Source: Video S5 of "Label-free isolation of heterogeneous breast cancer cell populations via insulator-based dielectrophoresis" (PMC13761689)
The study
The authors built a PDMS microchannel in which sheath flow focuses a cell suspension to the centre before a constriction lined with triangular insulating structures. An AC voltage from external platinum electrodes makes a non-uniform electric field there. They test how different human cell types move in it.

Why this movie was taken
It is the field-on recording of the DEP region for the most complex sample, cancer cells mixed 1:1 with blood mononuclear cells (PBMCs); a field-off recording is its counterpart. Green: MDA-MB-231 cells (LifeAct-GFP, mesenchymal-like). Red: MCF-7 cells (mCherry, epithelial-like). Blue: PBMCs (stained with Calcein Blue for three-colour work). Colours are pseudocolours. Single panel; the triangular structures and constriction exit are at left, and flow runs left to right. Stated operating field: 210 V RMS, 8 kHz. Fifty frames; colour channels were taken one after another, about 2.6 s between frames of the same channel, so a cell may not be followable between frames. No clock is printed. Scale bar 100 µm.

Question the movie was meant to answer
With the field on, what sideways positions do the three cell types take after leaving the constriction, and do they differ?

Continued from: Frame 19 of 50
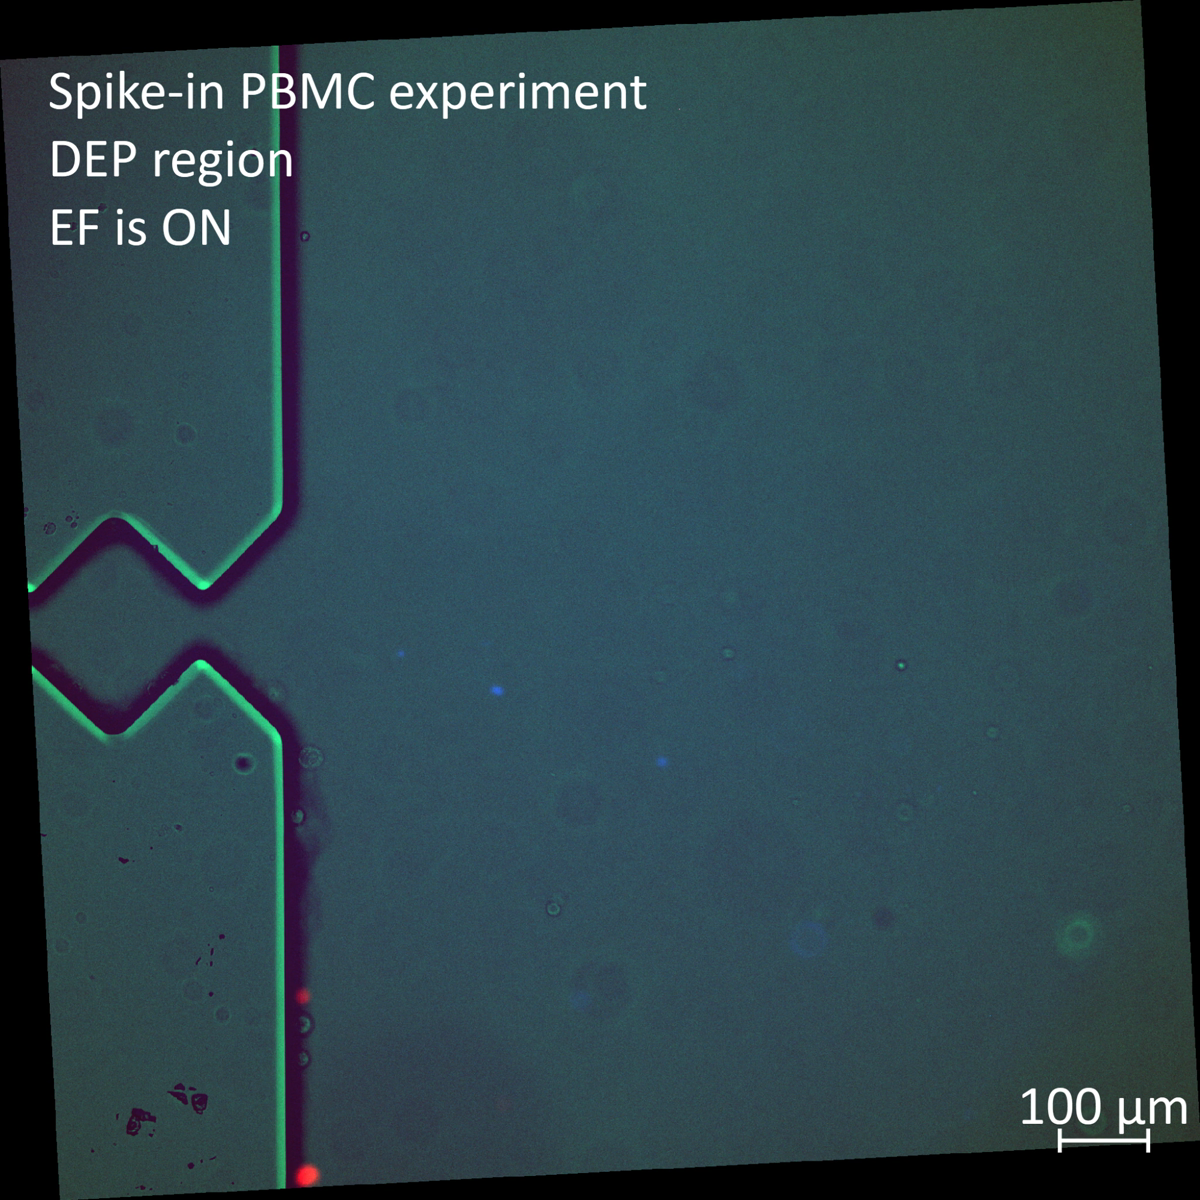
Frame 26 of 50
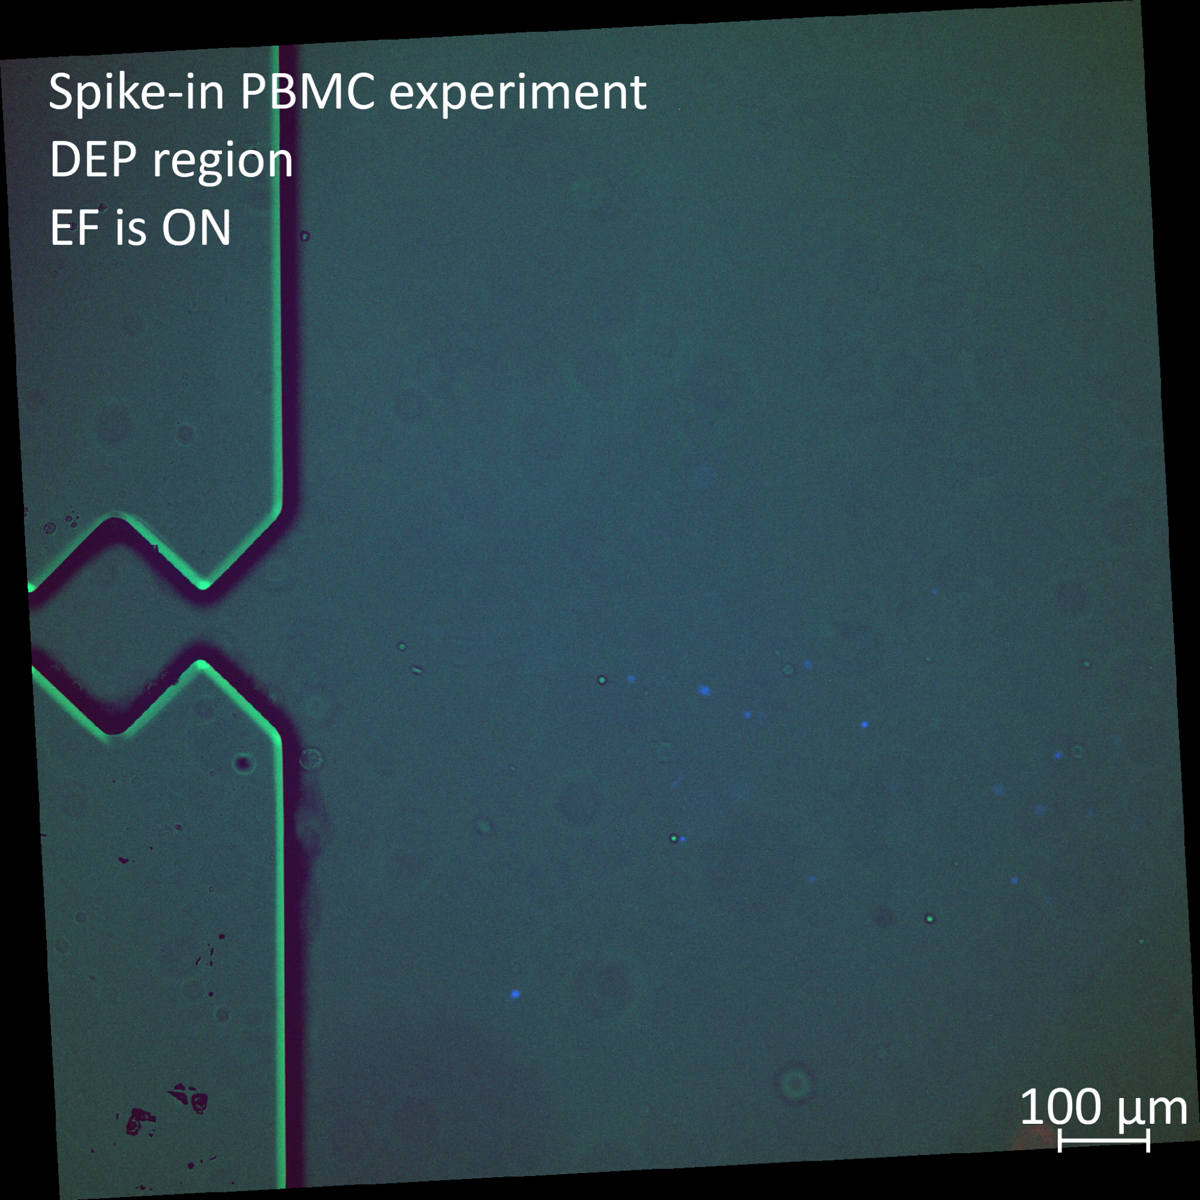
PBMCs now come through as a burst with almost no cancer cells, giving the clearest view yet of their own path. About a dozen fan out downstream, mostly 40–280 µm off axis, with one compact PBMC near 405 µm and a faint one about 155 µm on the opposite side. PBMCs occupy nearly the same range in the field-off recording, so this lean is mainly the flow and DEP adds little to it.

Before this, in frame 21, an MCF-7 cell again passed close to the last tip, and mCherry cells lay on the wall at about 385 µm. However, a compact MCF-7 cell far downstream was only about 170 µm out, and in frame 25 an MDA-MB-231 cell lay about 195 µm out, outside a defocused MCF-7 cell at 40 µm. The hint that MCF-7 cells travel farther out therefore fails again.

Near the outlet corner, a second MCF-7 cell has been permeabilised. It arrived in frame 24 at a different depth from the wall cells, and by frame 25 it had lost about three quarters of its mCherry while its outline kept its place; now no mCherry is left. An outline that arrives with the label and stays without it argues against a labelled cell simply moving on.

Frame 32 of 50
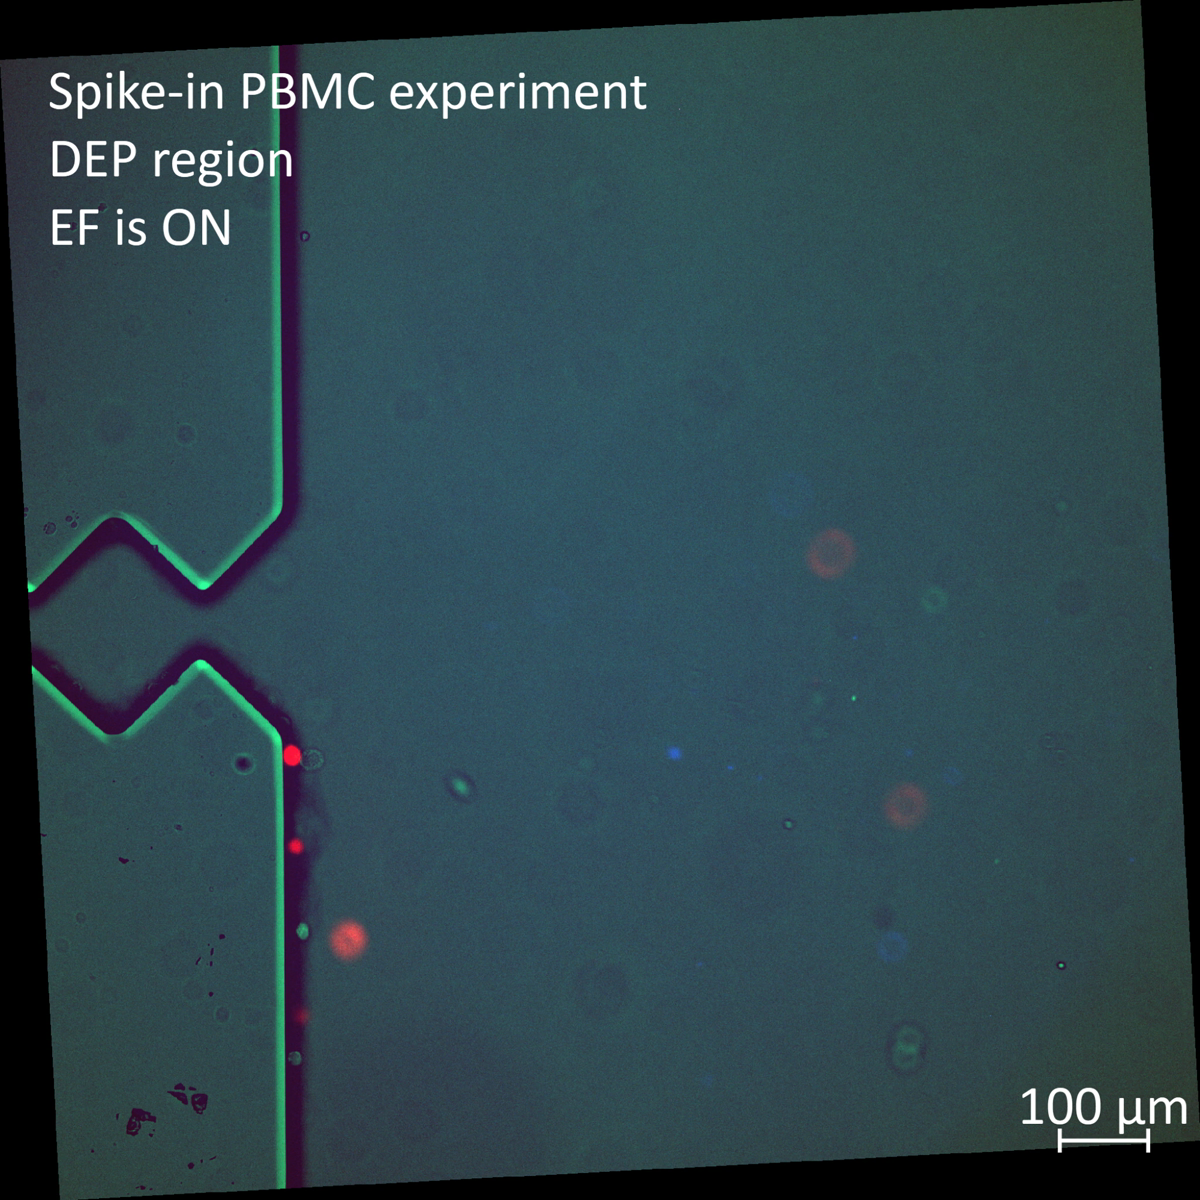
Cancer cells are again leaving as a mixed train along the outlet wall, and both types use this path. In frames 27 and 28, MCF-7 signals sat near the usual side of the last triangles, then on the last flank, where in frame 28 a broad plume of mCherry streamed from them into the outlet: another leak at the strongest part of the field. Now compact MCF-7 cells line the wall about 145, 245 and 430 µm off axis, with MDA-MB-231 cells among them at about 335 and probably 475 µm, and a large, bright MCF-7 signal lies just off the wall at 345 µm. This fits tip attraction followed by slow near-wall transport.

Farther downstream, defocused MCF-7 cells lie only about 200 µm out and, on the opposite side, 80 µm, so cancer-cell identity alone does not fix the path; depth and entry position probably matter too. A two-lobed outline about 465 µm out carries no clear LifeAct-GFP and cannot rank the two types. One defocused LifeAct-GFP signal about 650 µm out on the opposite side in frame 28 shows the one-sided path is not absolute.

PBMCs kept their inner bias (about 0–170 µm for most in frame 30), though a defocused one now lies near 355 µm. The permeabilised corner cell still persists, while the MCF-7 cell beside it retains mCherry.

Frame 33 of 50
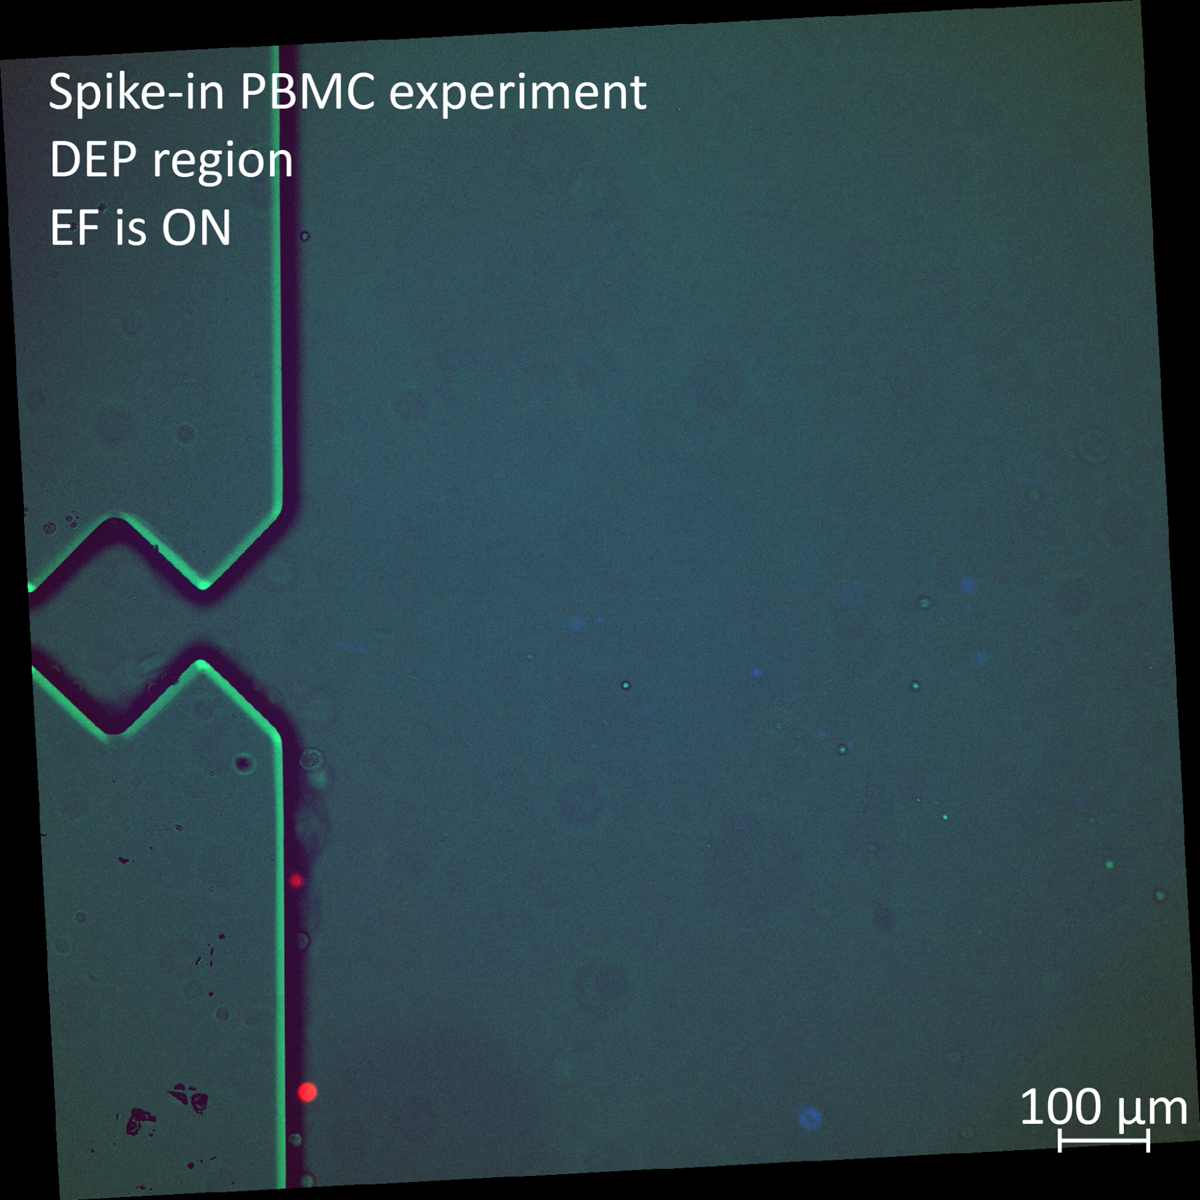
The MCF-7 cells on the outlet wall have thinned out, and the free-flowing cancer cells seen last frame have gone, leaving mostly PBMCs downstream. Two compact MCF-7 cells remain on the wall, about 280 and 515 µm off axis. If the nearer one is the cell previously at 245 µm, it crept only about 40 µm in one frame interval, fitting slow near-wall flow, but its identity is uncertain. The MCF-7 cell at the outlet corner has left its place with no outline visible there, so departure is likelier than mCherry loss.

The permeabilised corner cell persists, now with a hazy elongated outline against it. This outline has no clear net LifeAct-GFP, so it is an unidentified cell brushing past or catching on the adherent one. A faint elongated outline about 50 µm off axis between the last triangles may be another cell arriving.

Most PBMCs lie within 55 µm of the axis, one as a fast streak just past the exit. However, a defocused PBMC about 540 µm out matches the widest seen so far, so small size does not guarantee an inner path.

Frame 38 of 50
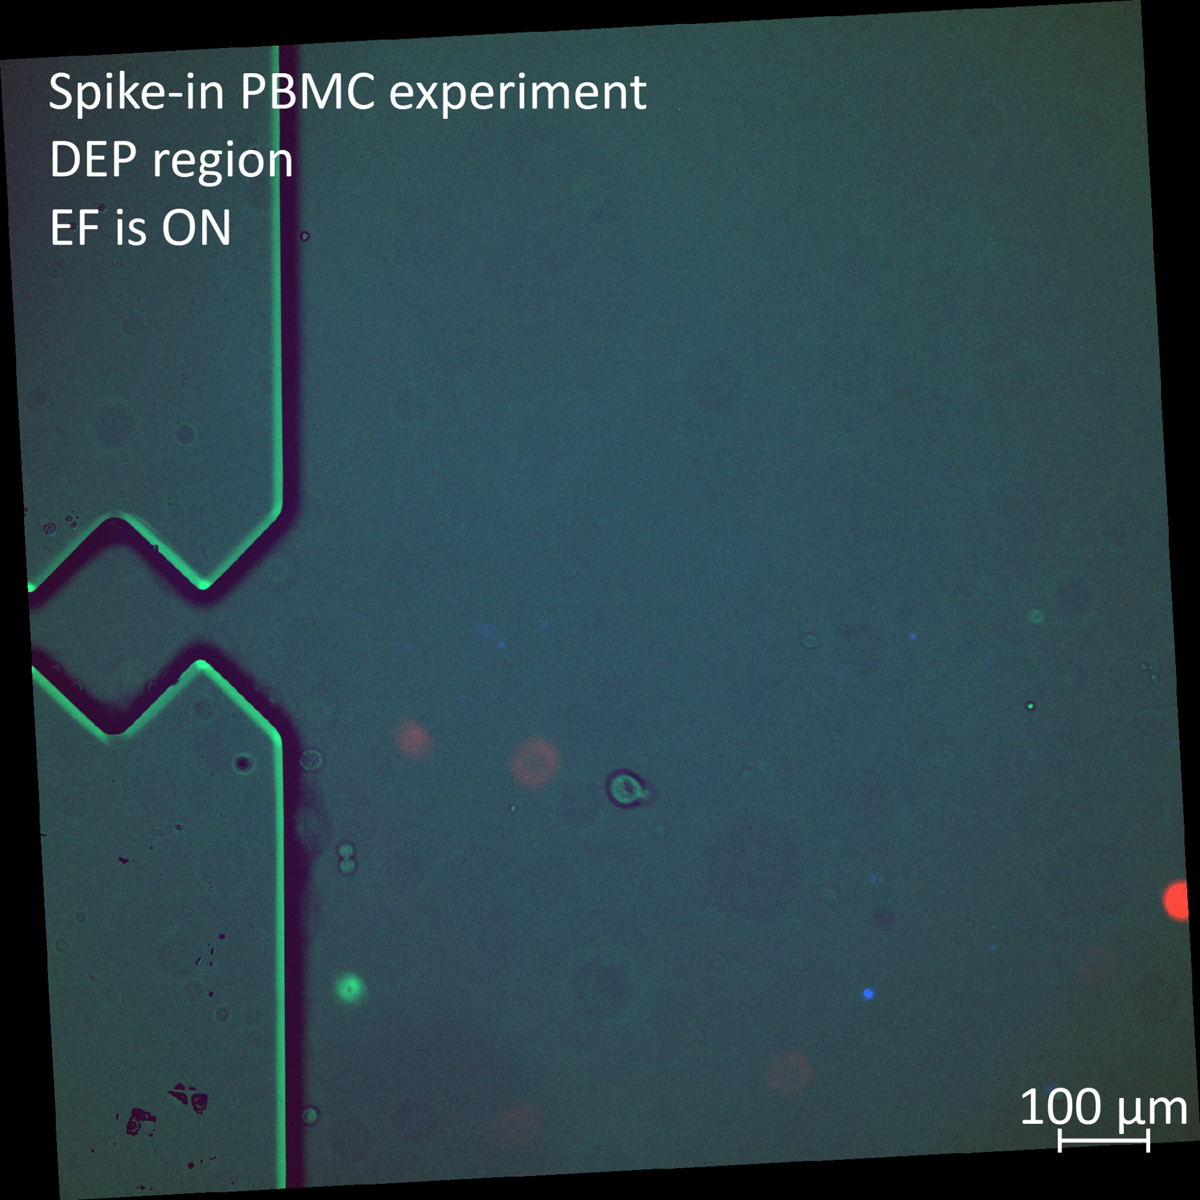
Both cancer types are again spreading across overlapping paths, and MDA-MB-231 cells now use the central one too. After a near-empty frame 35, a compact LifeAct-GFP streak crossed just past the exit almost on the axis in frame 36. Weak DEP or a different entry position or depth could explain this, so cancer-cell identity does not guarantee deflection. By frame 37, other MDA-MB-231 signals ranged from about 30 to 590 µm out.

An MCF-7 cell at the outlet wall apparently crept from about 235 to 260 µm between frames 36 and 37, again fitting slow near-wall flow. Now defocused MCF-7 cells span about 125–545 µm, bracketing an MDA-MB-231 cell at 400 µm. A very large mCherry signal at the downstream limit of view, perhaps a cluster or defocused cell, is only about 305 µm out.

PBMCs lie near the axis, but a compact one at 405 µm maintains the overlap. The hazy outline beside the corner cell had gone by frame 34, so it was not firmly caught; the permeabilised cell remains.

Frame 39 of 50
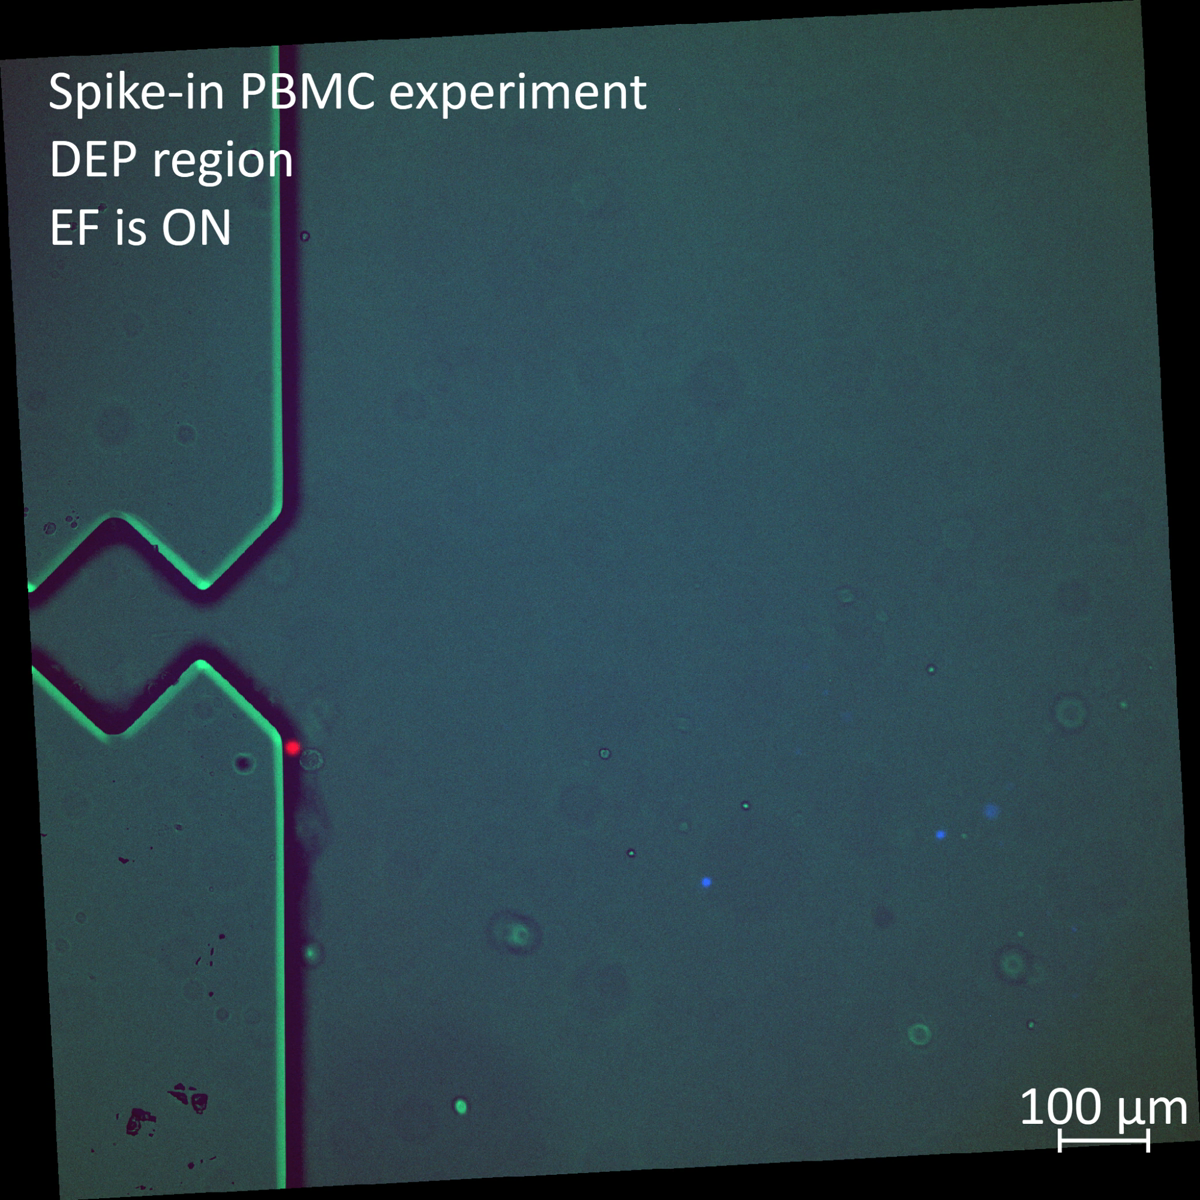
The MCF-7 group has been carried out of view within one frame interval, and two MDA-MB-231 cells now lie on the outer paths. A compact LifeAct-GFP cell is about 530 µm off axis near the outlet, and a broader one about 450 µm out farther downstream. The first is unlikely to be the cell previously at 400 µm, because its total LifeAct-GFP is several times weaker. Outlines about 340 and 375 µm out carry little or no net LifeAct-GFP and are not counted. The two clear MDA-MB-231 cells thus fall within the range of the MCF-7 cells just before them.

One compact MCF-7 cell has newly arrived at the outlet corner, beside the persistent permeabilised cell. This site again receives cells, but one frame cannot show holding.

The clearest PBMCs lie about 205–280 µm out, inside most of the cancer cells but well off axis. Since the field-off stream leans just as far, this offset is largely what the flow alone would give them.

